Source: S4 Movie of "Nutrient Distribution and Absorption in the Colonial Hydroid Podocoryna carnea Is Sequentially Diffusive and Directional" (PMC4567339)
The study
The authors feed a single polyp of a laboratory-grown colony an artificial food pellet containing Texas Red conjugated albumin, then image the fluorescence to follow where ingested protein goes. Colonies of different ages are compared. A colony consists of polyps joined by a network of fluid-filled tubes, the stolons (together the hydrorhiza).

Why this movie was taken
It is the long-duration record, from a mid-age colony (strain P3, not yet producing medusae) with one polyp fed, midway between colony centre and periphery. Images were acquired every 3 h for more than 6 days; the movie shows selected days. The first frame is a drawing: lines are stolons, circles are polyps; the single filled circle is probably the fed polyp (not labelled). Later frames show tracer fluorescence, in grey; brighter means more label. The printed clock is hours post-feeding (hpf); the last usable frame reads 96 hpf. The view is probably from the underside. Scale bar 1 mm. The caption's figure numbers seem to be off by one.

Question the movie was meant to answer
Where in the colony is the label found, and does this change over the days after feeding?

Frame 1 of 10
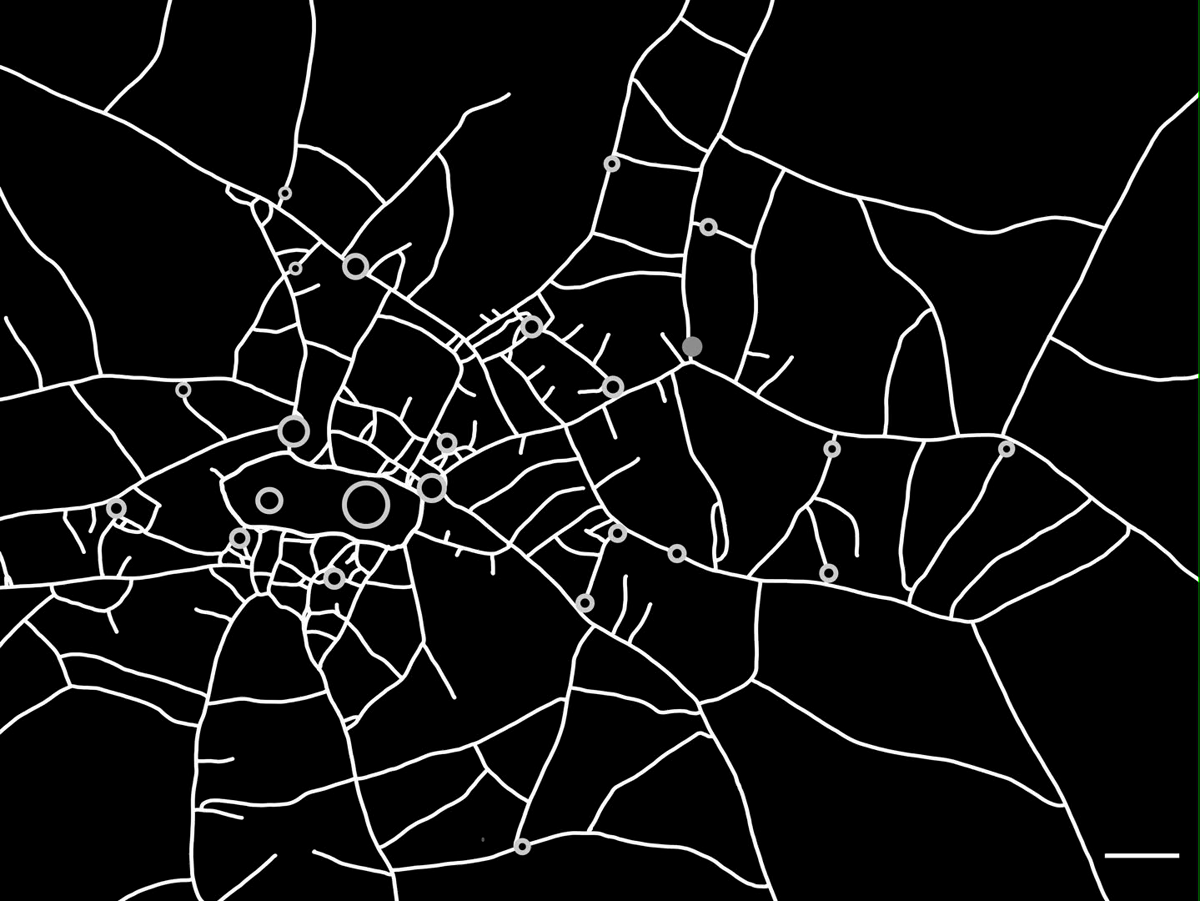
A *Podocoryna* colony is a single animal with many mouths: each polyp opens into stolons whose shared gastrovascular cavity makes its gut also its circulation. In this species a fed polyp contracts and drives fluid into the stolons (PMC4659590), and the flow runs back and forth (PMC3743812). In colonial hydrozoans generally, gland cells begin breaking prey down in the cavity, and gastrodermal cells of polyps and stolons engulf fragments and finish digestion inside themselves (PMC6733828). Food eaten by one polyp could therefore nourish distant ones, or be captured close to home.

The map shows the kind of plumbing that constrains this. The largest polyps sit at the colony centre, probably the oldest part, amid closely spaced, fused stolons; outward the mesh opens into longer stolons with few, small polyps. Fusions provide many alternative routes. Short blind branches could be growing tips or stalled ends; a single drawing cannot say which. The one filled polyp, presumably the fed one, sits beside a junction of several stolons, so its meal could travel toward the centre or the edge.

This drawing carries no tracer and no time. It records anatomy, not flow or uptake, and a growing colony may not have had every one of these connections when it was fed. Because digestion may cut the albumin apart, Texas Red will report where labelled protein or its fragments go, not necessarily intact protein.

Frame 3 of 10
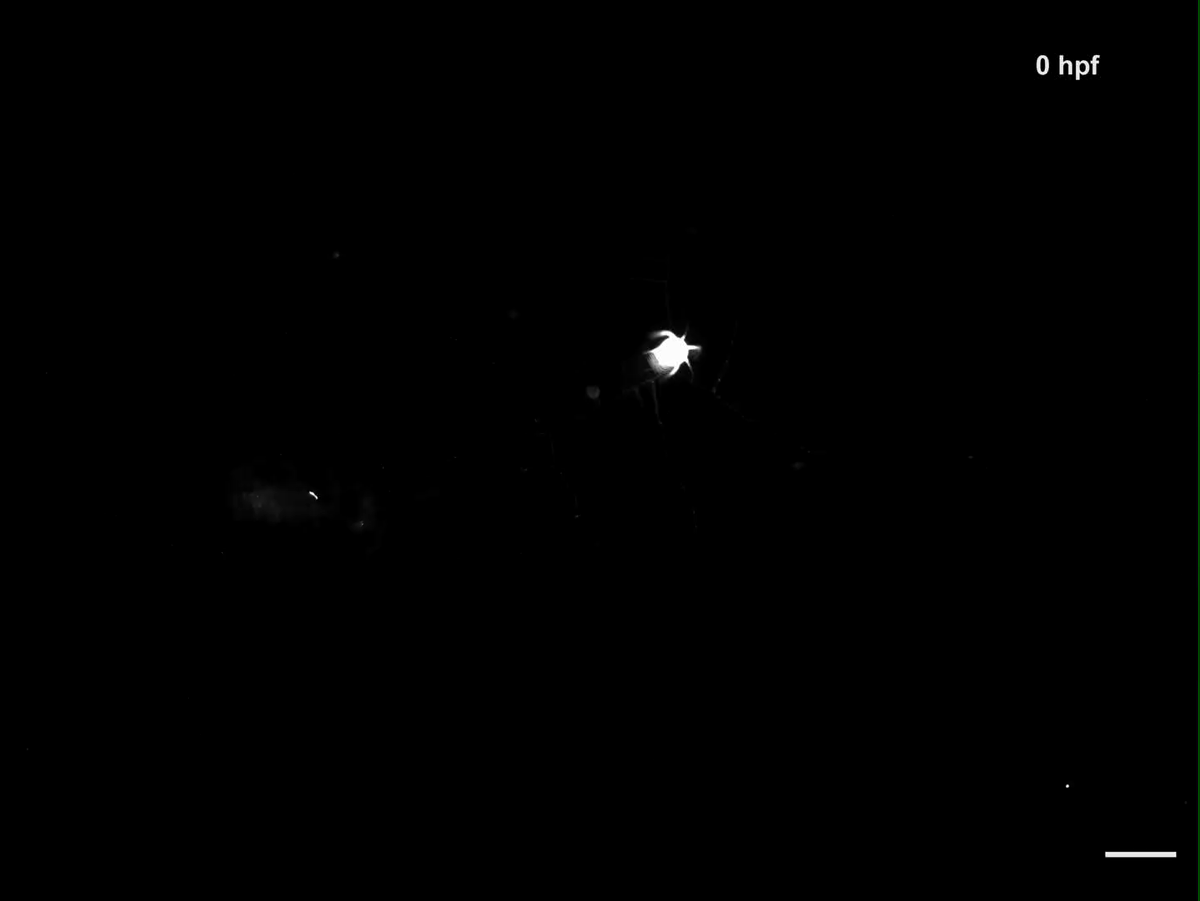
The fed polyp still holds essentially the whole meal, so this is the starting point: a large store of labelled protein in one stomach, before appreciable export. The Texas Red signal is concentrated in one polyp at the mapped position, confirming that the filled circle was the fed animal. Its short, curved rays are probably tentacles. In hydroids of this kind the tentacles have a solid gastrodermal core, so their brightness probably reflects residue from handling the pellet or light scattered from the saturated body rather than fluid filling them.

Neighbouring stolons, including short blind branches beside the fed polyp, show only faint traces. These could be a first leak of tracer, but scattered light or autofluorescence would look the same. The dim glow of a nearby polyp and of the large central polyps likewise cannot be counted as delivery: at 0 hpf it is probably background. Later gains must exceed this baseline to show distribution.

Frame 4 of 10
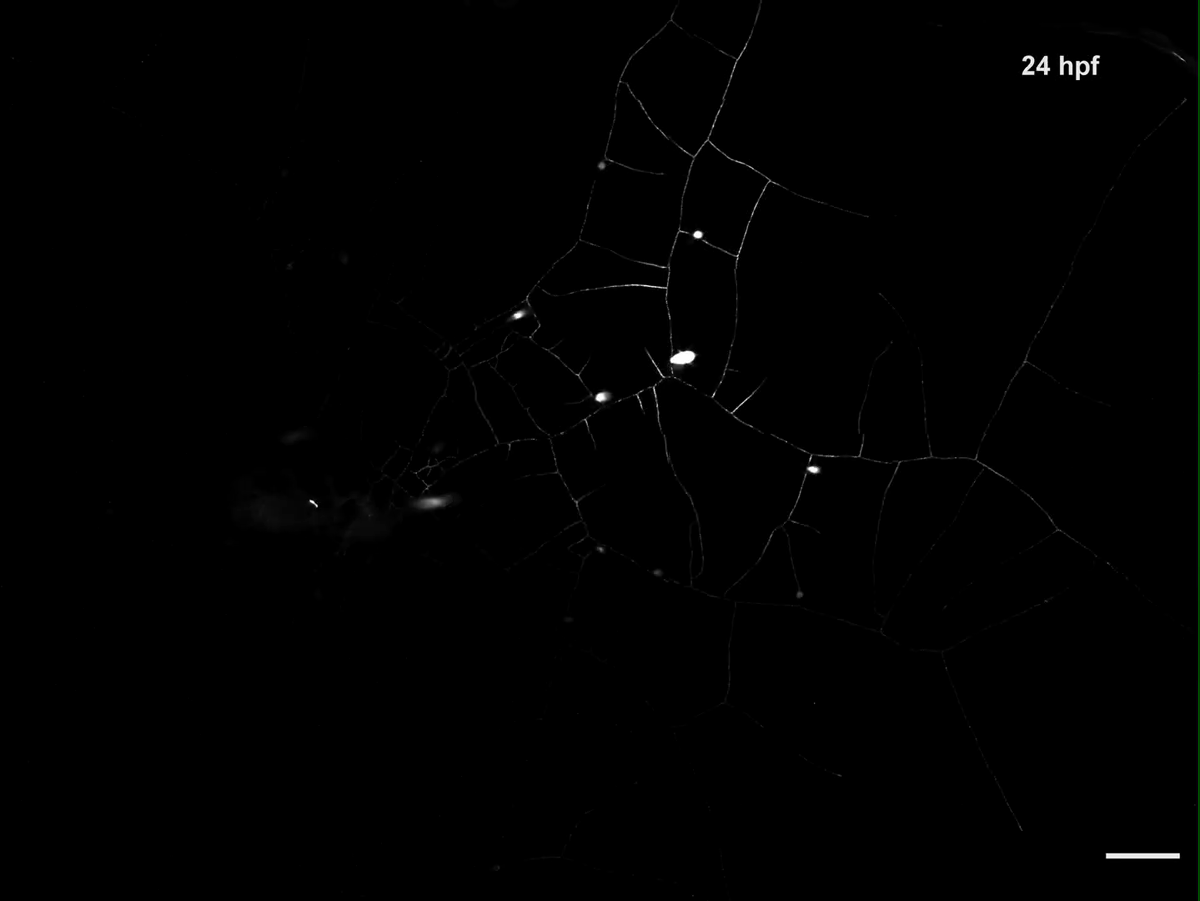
By 24 hpf the fed polyp has shared its meal through the stolons, mostly within its own sector but with one clear recipient at the colony centre. Its body is now compact, consistent with emptying, though it is still too bright to judge how much label it retains. Unfed neighbours now glow strongly, including the nearby polyp that was barely above background at 0 hpf, so this is real delivery. So does a large polyp about 4 mm away, at the edge of the centre facing the fed sector: it was practically dark at 0 hpf, and the fine stolon mesh beside its base is now labelled.

Label also reaches peripheral runners several millimetres away, probably carried by polyp-driven flow, since diffusion of intact albumin would be slow over that distance. Stolon label generally fades with distance, and the other central polyps and the far side stay near baseline. The bright central polyp shows that distance alone does not set a polyp's share; its size or a direct stolon route may matter. The stolons' grainy signal suggests uptake into gastrodermal cells, which engulf food in colonial hydrozoan stolons (PMC6733828), although particles in the lumen could look similar. Two blind branches beside the fed polyp are brighter than the through stolons they leave, so nearness to the source is not the whole reason; closed ends may trap label.

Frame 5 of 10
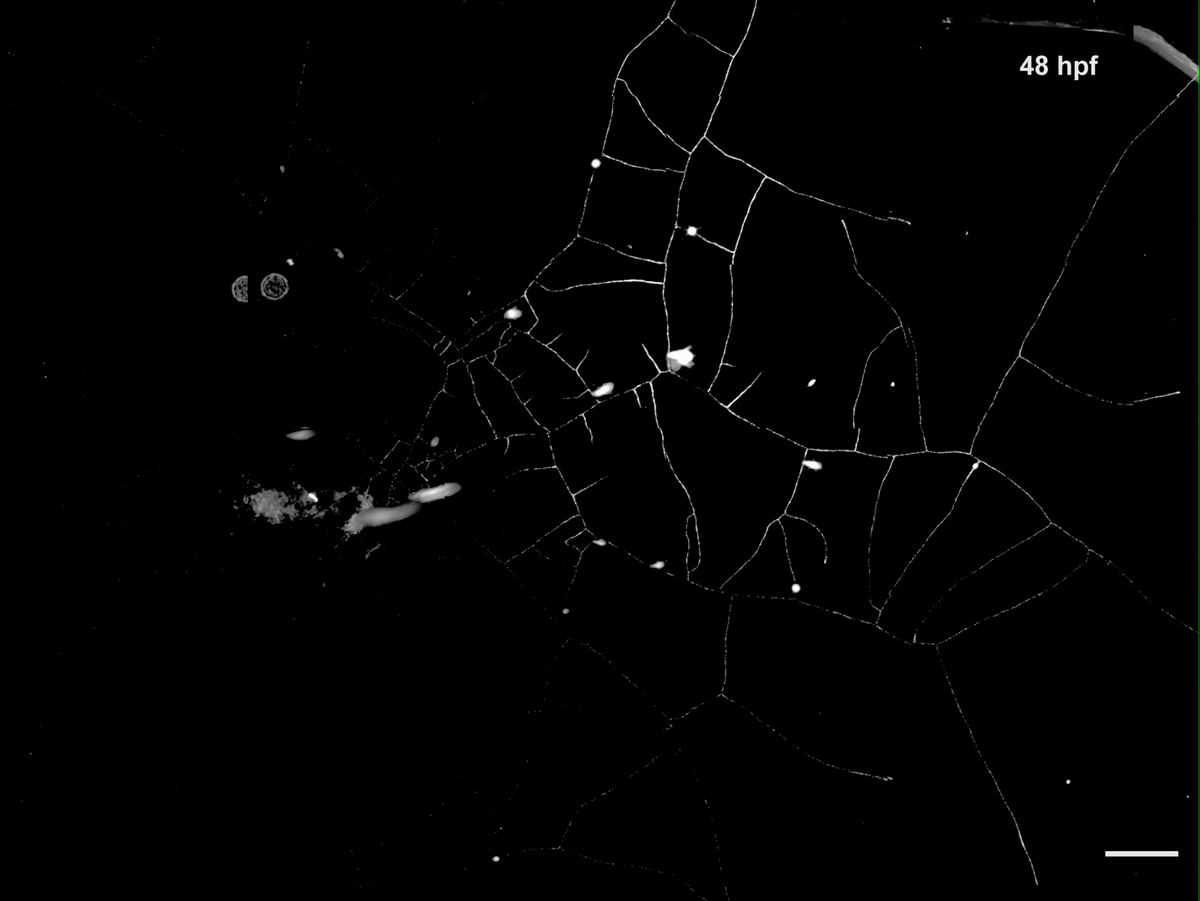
The colony appears to be keeping the label where it was first delivered while continuing to grow. At 48 hpf the same sector dominates: stolons and polyps around the fed animal remain bright, and stolon label thins into a broken, grainy trace toward the centre, where the large polyp facing the fed sector keeps its glow. Two days of shared flow have not evened it out, which favours capture by gastrodermal cells over tracer free in the lumen. The far stolons and the other large central polyps look brighter, but non-living objects brighten too, so much of this gain is probably display contrast.

Growth is more convincing. Several labelled peripheral runners end about 0.7–1 mm farther out, and a blind branch above the fed polyp now reaches the neighbouring stolon, probably fusing to add a loop. The last few tenths of a millimetre of some runners are brighter than the stolon just behind, about twofold in the upper runner and more in one farther from the fed polyp, although label otherwise falls with distance. Growing tips therefore seem to be enriched in label, by fresh delivery or by labelled cells being carried forward; the frames cannot separate these. The fed polyp remains bright, so it probably still retains label.

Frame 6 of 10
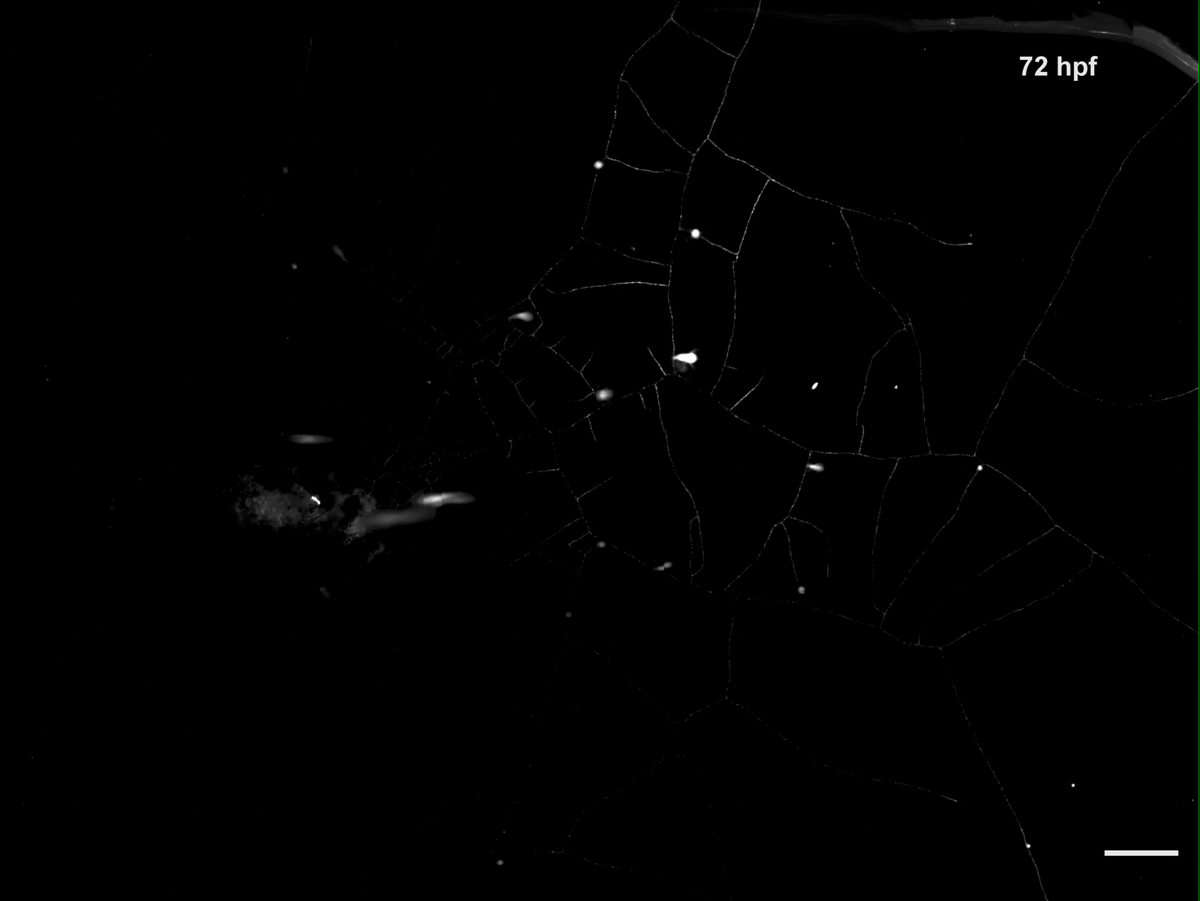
The colony keeps extending its edge while the label stays in the fed sector and collects at advancing tips. Three days after the meal, the same stolons and polyps around the fed animal carry most of the stolon tracer, with no new spread toward the centre, which continues to favour capture by cells. Everything looks dimmer, but the central polyps and non-living objects dim too, so real loss through digestion or dilution cannot be separated from display contrast.

Two labelled peripheral runners advance roughly 0.8–0.9 mm, within the range of tip speeds reported for this species (PMC4659590). Their last 0.3–0.5 mm is about three to four times brighter than the stolon just behind, and the bright stretch lies farther out than a day ago. It has thus moved with the tip instead of staying where it was, so growing tips either keep receiving label or carry labelled cells forward. A branch that stopped just short of the upper runner now reaches it, probably fusing into another loop.

By contrast, a well-labelled blind branch beside the fed polyp has not lengthened measurably since 24 hpf. Such branches are probably stalled ends, so bright label by itself does not mark a growing one.

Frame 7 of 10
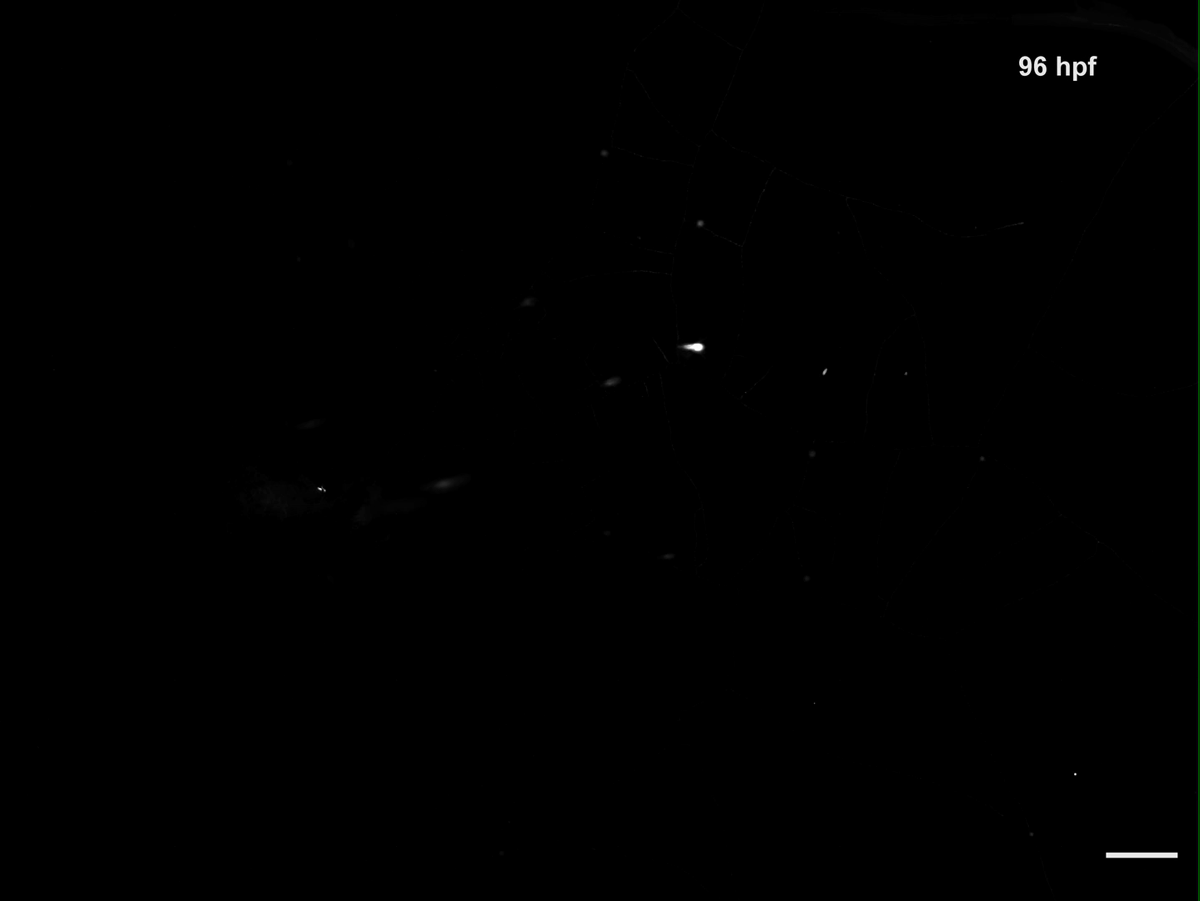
The fed polyp still holds the colony's most concentrated store of label four days after its meal. Unfed polyps and stolons fade sharply around it, but the central polyps and non-living objects fade too, so much of this is display contrast and real loss cannot be measured. The darker display does help in one way: the fed polyp stays far brighter than neighbouring unfed polyps, strengthening the case for retention rather than near-complete emptying. That store is probably label held in its gastrodermal cells, since in most hydrozoan polyps the mid-body gastrodermis is the main site of uptake and intracellular digestion (PMC6733828), though undigested residue in its stomach or Texas Red left after digestion would look the same.

Two runners are still growing, each by about 0.6–0.7 mm. The upper peripheral tip again carries a short bright end, several times brighter than the stolon behind it. The part that was bright a day ago now lies behind the tip and has faded into the rest of the stolon. That favours label travelling with an active tip, by repeated delivery or by labelled cells moving forward, over a deposit left where food once arrived. A blind branch beside the fed polyp also keeps visible label without growing, so label alone does not mark growth.

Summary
A *Podocoryna* colony has one branching gut: polyps digest prey, their contractions push fluid through the stolons, and gastrodermal cells take up what passes. At 0 hpf one polyp held nearly all the labelled protein. By 24 hpf label had reached neighbouring polyps, stolons millimetres away and one large polyp at the edge of the centre. From 48 to 72 hpf the same sector stayed dominant, with no clear further spread. Persistent, grainy stolon signal favours capture by cells over free circulation, but does not prove it. At 96 hpf the fed polyp was still brightest; the surrounding fading is partly display contrast.

The colony grew meanwhile. Labelled peripheral runners advanced roughly 0.6–1 mm per day, with ends brighter than the stolon behind them, and some branches met neighbouring stolons, probably fusing. The opening map needs rereading: it joins two runners to an outer stolon that neither had reached at 96 hpf. Both reach it at about 120 hpf, so the map shows late anatomy, not the network available at feeding.

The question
Label is found first in the fed polyp (frame 3), then in unfed polyps and stolons of its own sector, outward into the periphery, and in one central polyp (frame 4). Stolon label thins toward the centre and far side. Over the next days this regional pattern persists, while label collects at growing runner tips (frames 5 to 7). The fed polyp remains the brightest polyp at 96 hpf and in the very dim later frames, to 159 hpf.

The movie answers most of this. Location, early redistribution and tip enrichment are clear. Loss and small late transfers are not, because brightness scaling changes between frames. In a close-up record of the same sector with steadier brightness (87–129 hpf), an unfed polyp near the meal stays about level, arguing against rapid late loss there. Dye also need not mean intact protein.

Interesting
1. The upper runner's bright end travels with its tip. In the close-up record it stays several times brighter than the stolon well behind it, while the place it occupied at 87 hpf fades within about 15–18 h as the tip moves on. Enrichment is fairly certain; whether the tip receives nutrients preferentially or carries labelled cells forward is open. Photoconvertible gastrodermal cells could separate these.

2. Blind branches beside the fed polyp keep label, but the one measured does not lengthen from 24 to 96 hpf, while distant runners grow. Local food may not limit growth; flow or tip state might. The contrast is fairly certain, the cause speculative. Measuring flow and proliferation in both, and feeding different polyps, would test it.

3. The polyp at the edge of the centre, facing the fed sector, was dark at 0 hpf and among the brightest unfed polyps at 24 hpf, so autofluorescence alone does not explain it. It is probably a distant sink, drawing label past less-labelled tissue because of its size or a direct stolon route. Delivery is fairly certain, the reason a guess. Cutting that stolon before feeding, and comparing large and small polyps at equal distance, would test it.

